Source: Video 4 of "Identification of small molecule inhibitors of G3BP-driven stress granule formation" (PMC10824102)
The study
The authors made small molecules designed to bind a pocket in the NTF2L domain of G3BP1/2, RNA-binding proteins of stress granules (cytoplasmic assemblies of RNA and protein), and test in cultured cells what these molecules do to stress granules.

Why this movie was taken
It belongs to a set of four dose series, one per compound, in which cells get the compound before stress. The compound here is G3Ib′, the mirror-image form (enantiomer) of G3Ib, made for comparison with it. Human U2OS cells stably express G3BP1-GFP (green; shows where G3BP1 is). They were preincubated for 20 min, then exposed to 500 µM sodium arsenite, an oxidative stress, with the compound kept in the medium. Four panels, left to right: 0 (DMSO vehicle only), 5, 20 and 50 µM G3Ib′, as labelled; each is a different field of cells. Live spinning-disk confocal, 60× objective, one image per minute; imaging began immediately after arsenite was added. The printed clock runs from 0 to 30 min. No scale bar is given for the movie.

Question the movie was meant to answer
Does the distribution of G3BP1-GFP change during arsenite exposure, when and where in the cells, and does this differ between doses of G3Ib′?

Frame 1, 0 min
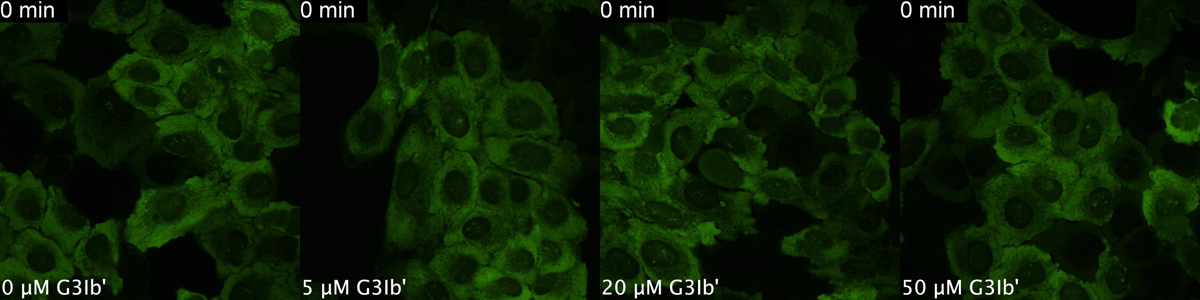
These U2OS cells keep G3BP1 dispersed through the cytoplasm, where in unstressed cells it is known to be soluble while most mRNA is being translated. Its NTF2L domain forms dimers and binds partners such as caprin-1 and USP10; its C-terminal regions bind RNA. From other work, arsenite activates the kinase HRI, which phosphorylates eIF2α and blocks initiation. Ribosomes run off, and the exposed mRNA lets G3BP1 dimers cross-link RNA and proteins into stress granules, usually within tens of minutes. A ligand in the NTF2L pocket could interfere with that network. G3Ib′, as the mirror image of G3Ib, tests whether any effect depends on the molecule's handedness, since a chiral pocket should distinguish the two.

Arsenite has only just been added, and the network has not condensed in any panel: G3BP1-GFP fills the cytoplasm diffusely and is largely excluded from nuclei, with no cytoplasmic granules evident. Twenty minutes of compound alone has therefore not visibly redistributed G3BP1, even at 50 µM. Cells differ in brightness, probably through reporter expression and height in the confocal section. Several nuclei contain small bright specks; being nuclear and present before stress can act, they should not be counted as stress granules.

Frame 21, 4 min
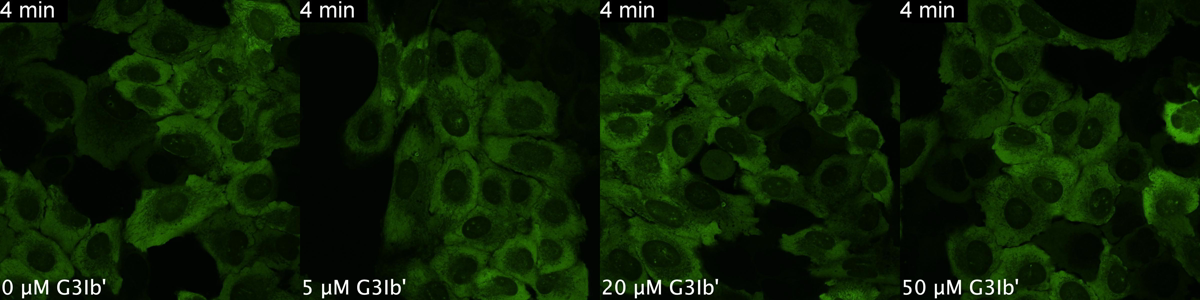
The cells are still in the lag before condensation: G3BP1-GFP remains diffuse in the cytoplasm in all four panels, with no clear granules after 4 min of arsenite. Signalling may already be under way but cannot be seen with this reporter. Arsenite must enter the cells and trigger eIF2α phosphorylation, and ribosomes already elongating need minutes to run off, so exposed mRNA is probably still too scarce to support a G3BP1-RNA network. Because vehicle cells have not responded either, the absence of granules at 5-50 µM says nothing yet about inhibition.

The nuclear specks persist without cytoplasmic counterparts, supporting their exclusion from the granule count. In the 20 µM field, one smooth cell lacking a dark nucleus pulls in sharply between 2 and 3 min and is still rounding at 4 min, when its cross-section is about a third smaller than at the start; a gap opens around it while its neighbours stay sharp and in place. It may be mitotic, or rounding up and detaching. A 50 µM cell also withdraws one edge abruptly between 1 and 2 min. These retractions precede any granule, so they are separate from condensation, and single cells do not show a dose effect.

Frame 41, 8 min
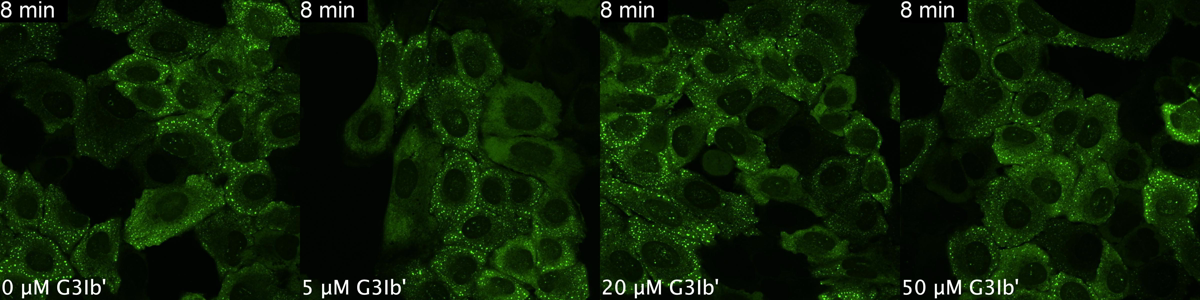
The cells have crossed the condensation threshold, and G3BP1 is moving from the soluble pool into stress granules at every dose, including 50 µM. Fine cytoplasmic grains first appear at about 6 min in a few vehicle and 20 µM cells. By 8 min most cells carry many bright puncta, from around the nucleus out to the edges, while the diffuse signal between them begins to dim. This abrupt onset fits a network that condenses once ribosome run-off has exposed enough mRNA. From 6 to 8 min detectable puncta become two to three times more numerous at every dose and also brighten, so new granules are forming while existing ones recruit G3BP1.

Neighbouring cells are not synchronous: two large 5 µM cells remain diffuse, and one elongated vehicle cell, still diffuse at 7 min, has only just gained fine grains along its edges. Because vehicle shows such delay too and 50 µM cells condense, the lag does not track dose, so G3Ib′ is not visibly blocking initiation. The rounded 20 µM cell stays smooth; its mitotic state is unconfirmed, but in other work the kinase DYRK3 helps to dissolve condensates as cells enter mitosis (PMC8097338). The nuclear specks are only beginning to brighten in some cells, so they are not the main response.

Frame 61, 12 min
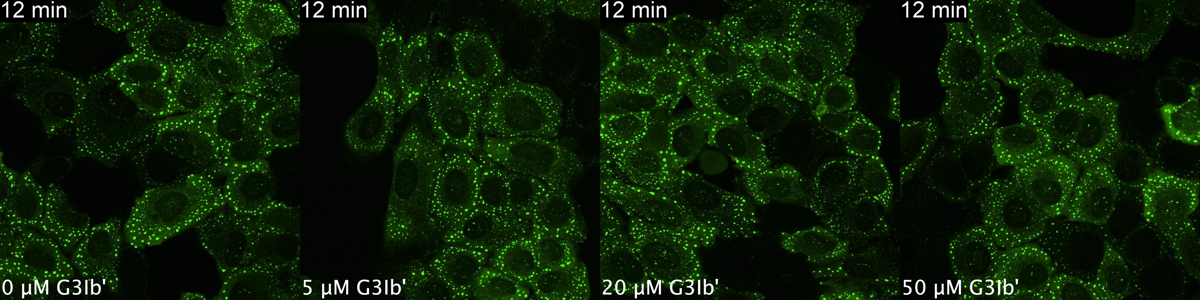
The cells now complete the main burst of condensation: between 8 and 12 min granules still gain in number at every dose, by roughly 20-70%, and the number then levels off, while each granule brightens by about half and the cytoplasm between them dims. New granules are thus still being added, and existing ones recruit soluble G3BP1, as more mRNA probably leaves polysomes. Fusion may contribute, but it does not yet reduce granule number overall.

The laggards also condense. The elongated vehicle cell fills with granules by 9-10 min, and the two large diffuse 5 µM cells follow one after the other, at about 9 and 10 min. Their lag was therefore a delay, not resistance, and shows no dose order. At 50 µM granules still grow, so G3Ib′ has not visibly prevented condensation.

The nuclear specks, though present before stress, now join the response: several brighten two- to threefold, and a rod-like one at 20 µM resolves into two round puncta. They may be nuclear bodies that take up G3BP1, which this reporter cannot identify.

The rounded 20 µM cell and a small smooth patch between granular cells nearby stay smooth. Between 11 and 12 min, 50 µM neighbours abruptly separate, opening a gap, probably by contraction or lost adhesion; one event cannot be assigned to compound or arsenite.

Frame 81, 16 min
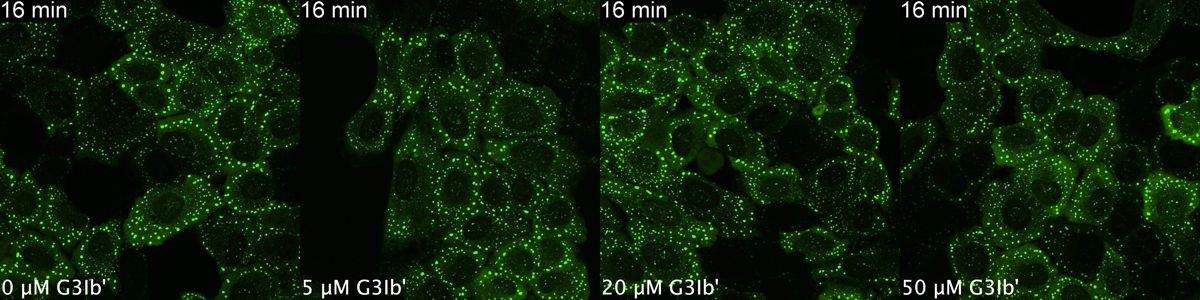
The cells are now shifting from condensation to coarsening: at every dose granule number has stopped rising and falls slightly, by about 2-5% from 12 to 16 min, while individual granules go on brightening by roughly 15%. Continued recruitment therefore still does most of the work, with fusion starting to offset the birth of new granules. In the 20 µM field some neighbouring granules lie in touching pairs or short elongated bodies beside nuclei, as expected if encounters lead to fusion, probably aided by microtubule-based transport: in other work, depolymerizing microtubules slows granule movement and leaves more, smaller granules (PMC3132543). One cell in that field nevertheless keeps a dense crowd of fine grains around its nucleus, with no net loss, although the grains brighten.

The same progression occurs in vehicle and at 5 and 50 µM, and no cell visibly disassembles its granules. G3Ib′ therefore does not visibly stop maturation either.

The rounded 20 µM cell remains smooth. A small smooth patch between granular cells nearby also persists; whether it is a separate cell is unclear. The nuclear specks stay brighter than before stress.

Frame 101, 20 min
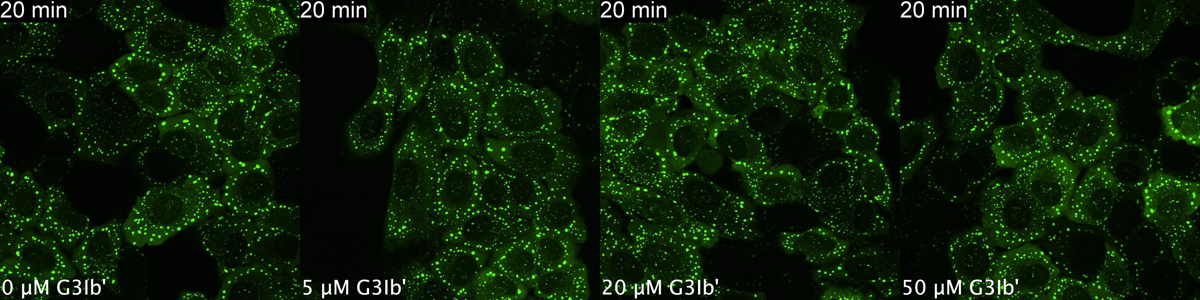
The cells are now near a plateau: stress granules persist at every dose, with no new wave of condensation and no dissolution. The G3BP1 signal held in granules rises only about 10-15% from 16 to 20 min, against about 30% in the preceding 4 min, and granule number falls slightly. This fits continued arsenite stress keeping translation blocked, so the mRNA that supports the network stays available.

Coarsening by encounter is now visible. In the 20 µM field, two granules beside a nucleus come into contact at 17 min and form one body by 18 min, and another pair nearby draws together until the two touch at 20 min. These changes support fusion, although overlap within the optical section could mimic it. Most other granules only shift slightly, and one cell keeps a dense field of fine granules beside neighbours with coarser ones, so maturation differs from cell to cell within a dose.

Cells at 50 µM hold their granules as vehicle cells do, so G3Ib′ shows no visible delayed dissolving effect. The nearby smooth patch and the rounded cell remain granule-free; the latter has drawn in to well under its starting cross-section. The nuclear specks remain brighter than before stress.

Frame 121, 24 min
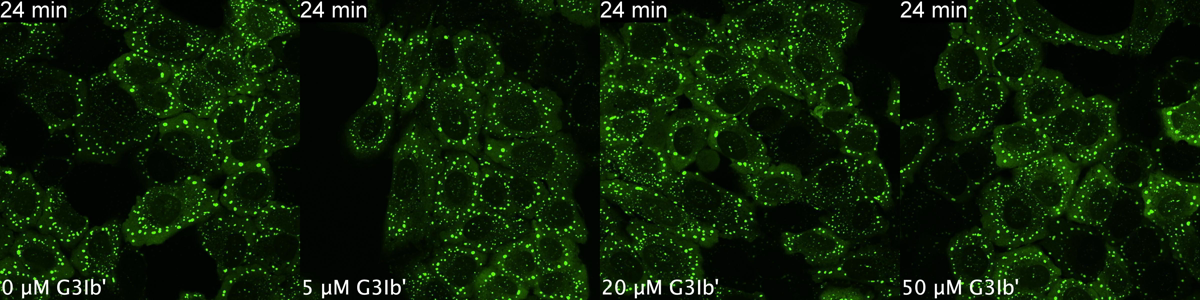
The cells stay near the plateau, with stress granules neither dissolving nor forming in a new wave between 20 and 24 min at any dose, but granules still merge. In the 20 µM field, the pair that touched at 20 min becomes one compact body by 23-24 min, and two larger granules that had approached each other join at 23 min into a rod about three times as long as wide. In the 50 µM field, close puncta beside a dim cell likewise become a compact, brighter body by 22-24 min. Fusion explains these best, though movement through the optical section could contribute. It also fits the slow fall in granule number.

Condensation has not used up all the G3BP1. The brightest 50 µM cells keep a clear diffuse signal between granules, while dim neighbours have small granules in a darker cytoplasm. The soluble pool thus appears to scale with expression rather than settle at one fixed level, perhaps because exposed RNA or other partners limit assembly; cell thickness may add to the difference. Vehicle cells also keep a diffuse pool, so it is not evidence that G3Ib′ blocks recruitment.

The rounded 20 µM cell still lacks granules, and the nuclear specks persist.

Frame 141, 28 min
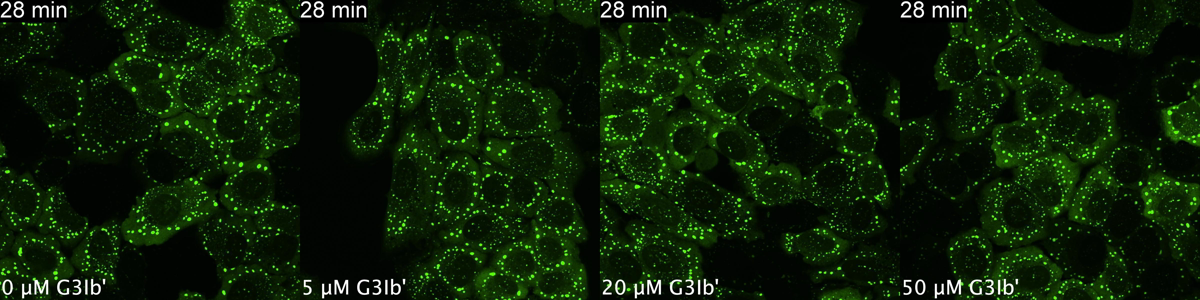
The cells remain near the plateau from 24 to 28 min: stress granules persist at every dose with no new wave of assembly and no dissolution, as expected while arsenite probably keeps initiation blocked. G3Ib′ at 50 µM still neither prevents nor visibly reverses condensation.

Remodelling is confined to neighbouring granules, and it shows that fused granules can relax. In the 20 µM field, the rod made by two granules at 23 min shortens to a compact, nearly round body by 25-26 min, so fusion and rounding take about 2-3 min there. An elongated body along the nucleus of a nearby cell shortens more slowly. By contrast, granules beside another nucleus make a rod about three times as long as wide that does not shorten through 28 min. Granules within one dose therefore differ in how readily they round up, perhaps because their internal networks differ or because something nearby holds them; rotation or movement through the optical section could also affect single shapes.

A very dim cell in that field keeps only small, sparse granules beside brighter neighbours with larger ones, consistent with G3BP1 supply influencing granule size. The rounded cell stays smooth.

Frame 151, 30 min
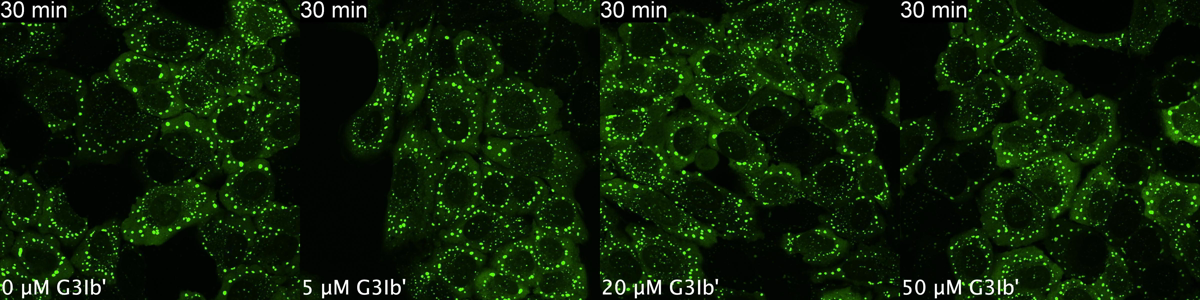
The cells end the 30 min still near the plateau, with granule number and size little changed since 28 min at every dose. Granules differ in shape relaxation even within the 20 µM field: the elongated body along one nucleus is now a compact oval, whereas the rod beside another keeps a length about three times its width, and a neighbouring cell keeps many fine granules around its nucleus. Granules thus can behave like slowly relaxing liquids, but some are arrested or held in place; the optical section may hide part of each shape.

Over the whole movie, G3BP1 condensed from about 6 min, reached its greatest granule number at 10-14 min, then coarsened slowly and held its granules at 50 µM much as in vehicle. G3Ib′ therefore does not block or reverse assembly here, although granules at 50 µM end with about a fifth less signal than in this vehicle field. In the companion movie with the mirror-image G3Ib, granules are delayed and reduced at 5 µM and largely absent at 20 and 50 µM, so inhibition depends on handedness, as expected for specific pocket binding. The rounded 20 µM cell remains granule-free, for reasons this reporter cannot resolve.

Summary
G3BP1 is a soluble cytoplasmic protein until stress exposes mRNA. From other work, arsenite blocks initiation through HRI and eIF2α (PMC13036192), ribosomes run off (PMC2848580), and G3BP1 dimers cross-link the freed mRNA into stress granules. Here G3BP1-GFP stayed diffuse for the first few minutes, as expected for a lag while signalling and run-off proceed. Fine granules appeared at about 6 min, and by 8 min most cells had condensed G3BP1 throughout the cytoplasm, at every dose. Late cells, including one vehicle cell and two 5 µM cells, followed at 8-10 min. Granule number rose until about 10-14 min, then fell by some 15-20% by 30 min while granules brightened and enlarged, first mainly by recruitment and later visibly by fusion. From about 20 to 30 min granules persisted with only local remodelling, consistent with a continuing translation block. Some fused granules rounded up within 2-3 min; others stayed rod-shaped. Small nuclear specks were present before stress, and several brightened two- to threefold during the response.

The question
Yes: G3BP1-GFP moves from a diffuse cytoplasmic pool (0 min) into granules across the cytoplasm (8 min), which coarsen slowly (16 min) and persist (24 and 30 min). This part is clear. No dose of G3Ib′ prevented, consistently delayed or reversed assembly: half of the final granule signal was reached at about 10.3, 11.0, 10.2 and 10.4 min at 0, 5, 20 and 50 µM. The final signal was about 20% lower at 50 µM than in vehicle; with one field per dose, a modest effect is neither shown nor excluded. The companion G3Ib movie, measured the same way, ended at about half of its vehicle at 5 µM and at about one-seventh at 20 and 50 µM, so the assay does detect inhibition and it depends on handedness. This movie alone cannot show whether G3Ib′ entered cells.

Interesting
Onset differs by several minutes between neighbours in the same medium. Cells may differ in arsenite uptake, eIF2α phosphorylation, ribosome run-off or G3BP1 level. The asynchrony is clear; its cause is a guess. Imaging a translation reporter alongside G3BP1, with onset plotted against starting intensity, would separate these.

Bright cells keep more diffuse G3BP1 between granules than dim cells: at every dose roughly half to two-thirds of the starting level remains, whatever that level was. If real, soluble G3BP1 is not held at one saturation concentration, perhaps because exposed RNA or partners limit assembly. I am moderately sure, since cell thickness and out-of-focus light contribute. Volumetric calibrated imaging, with G3BP1 or RNA supply varied, would test it.

Nuclear specks brightened alongside the cytoplasmic granules. They may be nuclear bodies that take up G3BP1; some later puncta may be granules above or below the nucleus. The brightening of specks present from the start is clear, their identity is not. Nuclear-body markers with full-depth imaging would identify them.

One rounded 20 µM cell stayed granule-free while its neighbours condensed, and its cross-section fell by nearly half in the first 6 min, then more slowly. It may be mitotic, as DYRK3 is known to dissolve condensates at mitotic entry (PMC8097338), or dying or detaching. The lack of granules is clear, its state is not, and it is a single cell. DNA and viability dyes, with eIF2α phosphorylation staining, would distinguish these.

